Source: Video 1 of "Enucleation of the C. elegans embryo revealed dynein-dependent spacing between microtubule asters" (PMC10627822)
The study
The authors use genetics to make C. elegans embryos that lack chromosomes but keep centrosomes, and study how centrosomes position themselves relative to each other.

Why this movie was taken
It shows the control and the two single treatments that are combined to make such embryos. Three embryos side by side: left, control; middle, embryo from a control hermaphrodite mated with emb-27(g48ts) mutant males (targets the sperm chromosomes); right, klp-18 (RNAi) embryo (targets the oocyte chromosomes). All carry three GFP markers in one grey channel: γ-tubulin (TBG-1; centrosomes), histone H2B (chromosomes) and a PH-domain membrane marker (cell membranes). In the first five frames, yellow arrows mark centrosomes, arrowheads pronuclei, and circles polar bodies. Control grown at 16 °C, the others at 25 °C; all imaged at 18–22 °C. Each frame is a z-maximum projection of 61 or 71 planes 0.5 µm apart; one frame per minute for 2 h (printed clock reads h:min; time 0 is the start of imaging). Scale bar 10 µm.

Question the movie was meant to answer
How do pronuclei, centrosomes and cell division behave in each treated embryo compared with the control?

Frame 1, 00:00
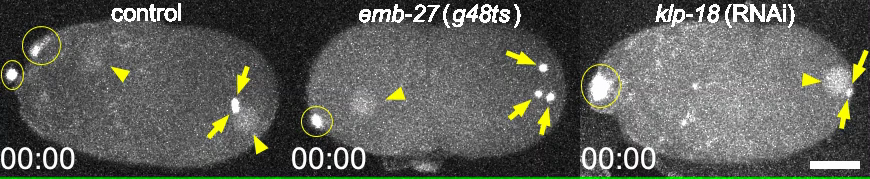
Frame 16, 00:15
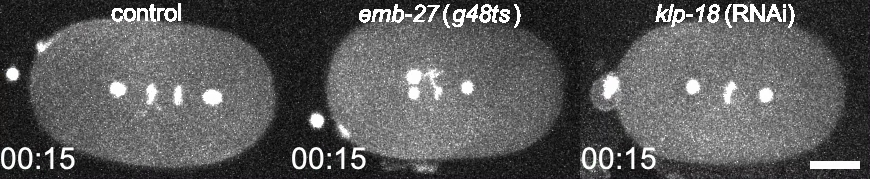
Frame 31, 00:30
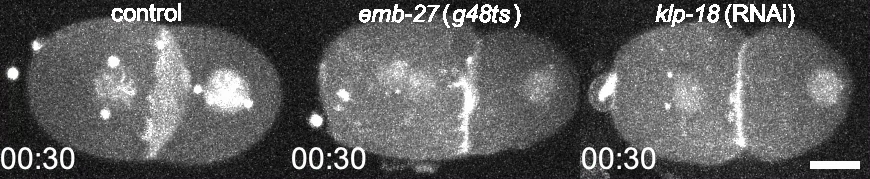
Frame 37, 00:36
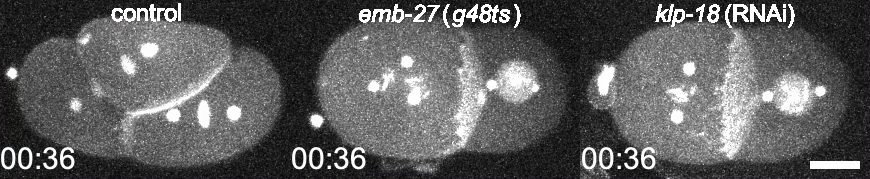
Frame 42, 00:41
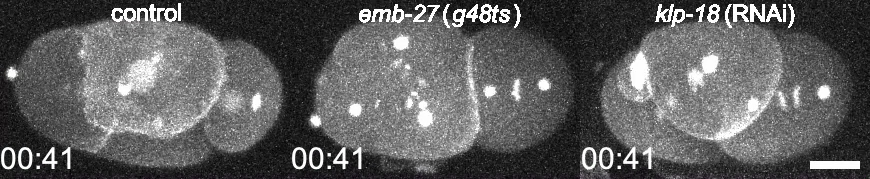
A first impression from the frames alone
Nucleus-free centrosomes move much farther apart than nucleus-attached ones at a comparable stage. Seen: the three posterior centrosomes touch no visible nucleus, yet they spread to roughly 14-17 µm before the oocyte pronucleus arrives. In the control and klp-18 embryos the pair stays within about one pronuclear diameter. Inference: centrosomes have a nucleus-independent separating force (cortical or cytoplasmic pulling, or cortical flow during pseudocleavage), and the nuclear envelope normally limits spacing as much as it drives separation.

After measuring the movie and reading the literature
Centrosomes without a sperm nucleus spread wider
In one worm egg fertilised by a sperm lacking chromosomes, two of the three distances between the sperm-derived centrosomes grew to about twice the normal spacing, and the spread shrank within a minute when the egg's own nucleus reached them.

What could not be tested comes first. There is one emb-27 embryo, it has three centrosomes rather than two, the movie is a flat projection, and no force was perturbed at this stage. The claim is about spacing in that embryo, not about cause.

A sperm brings the centrosomes into the worm egg, and normally they ride on the sperm's nucleus. Here the sperm lacks chromosomes, and a contrast test that finds the oocyte and control sperm nuclei finds nothing that follows the centrosomes. The longest distance among the three grows from about 6 to 16.8 µm in five frames and is 14.6 µm one minute before the oocyte nucleus arrives. The control pair is 6.5 µm apart one minute before its own nuclei meet, and the two meetings fall within a minute of each other.

Several measurements cut the other way. Only two of the three pairs over-spread. The shortest is 3.3-3.6 µm in frames 6-7, closer than control, although depth could hide more. Control and klp-18 pairs also later reach 10-11 µm, beyond one pronuclear diameter. The largest of three distances is biased upward. However, the pair that was closest at the start ends 13.3-14.6 µm apart in all 32 ways of linking the foci with steps up to 7 µm per minute. Some linkages with steps up to 9 µm would spare it.

When the oocyte nucleus sweeps back and touches the centrosomes, the longest distance drops from about 14 to 9 µm within a minute, and they then sit on its surface. This was seen once and could include some rotation.

The likely cause is dynein pulling from cortex and cytoplasm without a nuclear tether. The support is from print: one cycle later, removing dynein nearly stops early separation in enucleated embryos (Fig 3B). Flow alone is a weaker rival, because early centrosomes stay together in dynein-depleted embryos that keep their furrow. Mutual spacing among three centrosomes remains a live contributor.

The idea is not new. The source paper says one-cell centrosomes separate without nuclear attachment, plots wider later spacing in zyg-12 and enucleated embryos (though enucleated equals control early on), and must tether centrosomes to an 8 µm nucleus in its model. Another study removed the sperm nucleus differently and saw separation along the female nucleus once cortical dynein was gone. Fig 1B shows this embryo without distances. What remains is a single recapture event; 3D tracking of two-centrosome siblings would settle it.

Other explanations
1. Extra centrosome/non-sister effect: three centrosomes, 5-6 µm apart already in frame 1 for two pairs; the longest of three is biased upward. Against: the initially closest pair also reaches 13.3-14.6 µm in all linkages up to 7 µm/min, but some faster linkages spare it. Mutual spacing among three could itself enlarge distances. Contributor 50%; not excluded. 
2. Flow alone. For: pseudocleavage furrow in frames 2-8. Against: dhc-1 embryos with intact myosin keep the early pair together, though those embryos have nuclei. 10% as sole cause. 
3. Stage or temperature mismatch. Meeting times match within 1 min; growth 16 against 25 °C. 5%. 
4. Hidden sperm nucleus. Contrast test negative with positive controls. 3%. 
5. Rotation in projection explains the shortening at frames 7-8. Centrosomes end on the pronucleus, so real approach is likelier; 20%.

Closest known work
Nearest: PMC10627822 (source, opened): same embryo, same nucleus-independent spacing, nuclear limit assumed in the model; other stages measured. 
PMC5838244 (passages read): top-2(it7) zygotes lack the male pronucleus but keep centrosomes; separation is driven jointly by cortical and nuclear dynein; with cortical dynein also depleted, centrosomes stay together until they reach the female pronucleus, then separate along it. Same: nucleus-free zygotic centrosomes captured by the female pronucleus. Differs: no over-spreading to reverse. 
De Simone 2016 and Malone 2003: known only through those two papers, not opened. 
PMC7072840 (searched, reference list only). PMC10791920 (LINC complex, human cells; abstract opening only). 
Left as new: one-cell distances in one emb-27 embryo, and one shortening event on contact.

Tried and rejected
Spot detection without masking yellow marks gave noise, replaced by a check. Centroid refinement merged close foci in emb-27 frames 3 and 8 and control frames 1-2; those values come from a check or 39. The first nucleus test followed a cytoplasmic gradient and was dropped for the disc/ring test that sees the known pronuclei. True sister identity and 3D distance cannot be recovered. The search for the Kondo and Kimura emb-27 work failed.

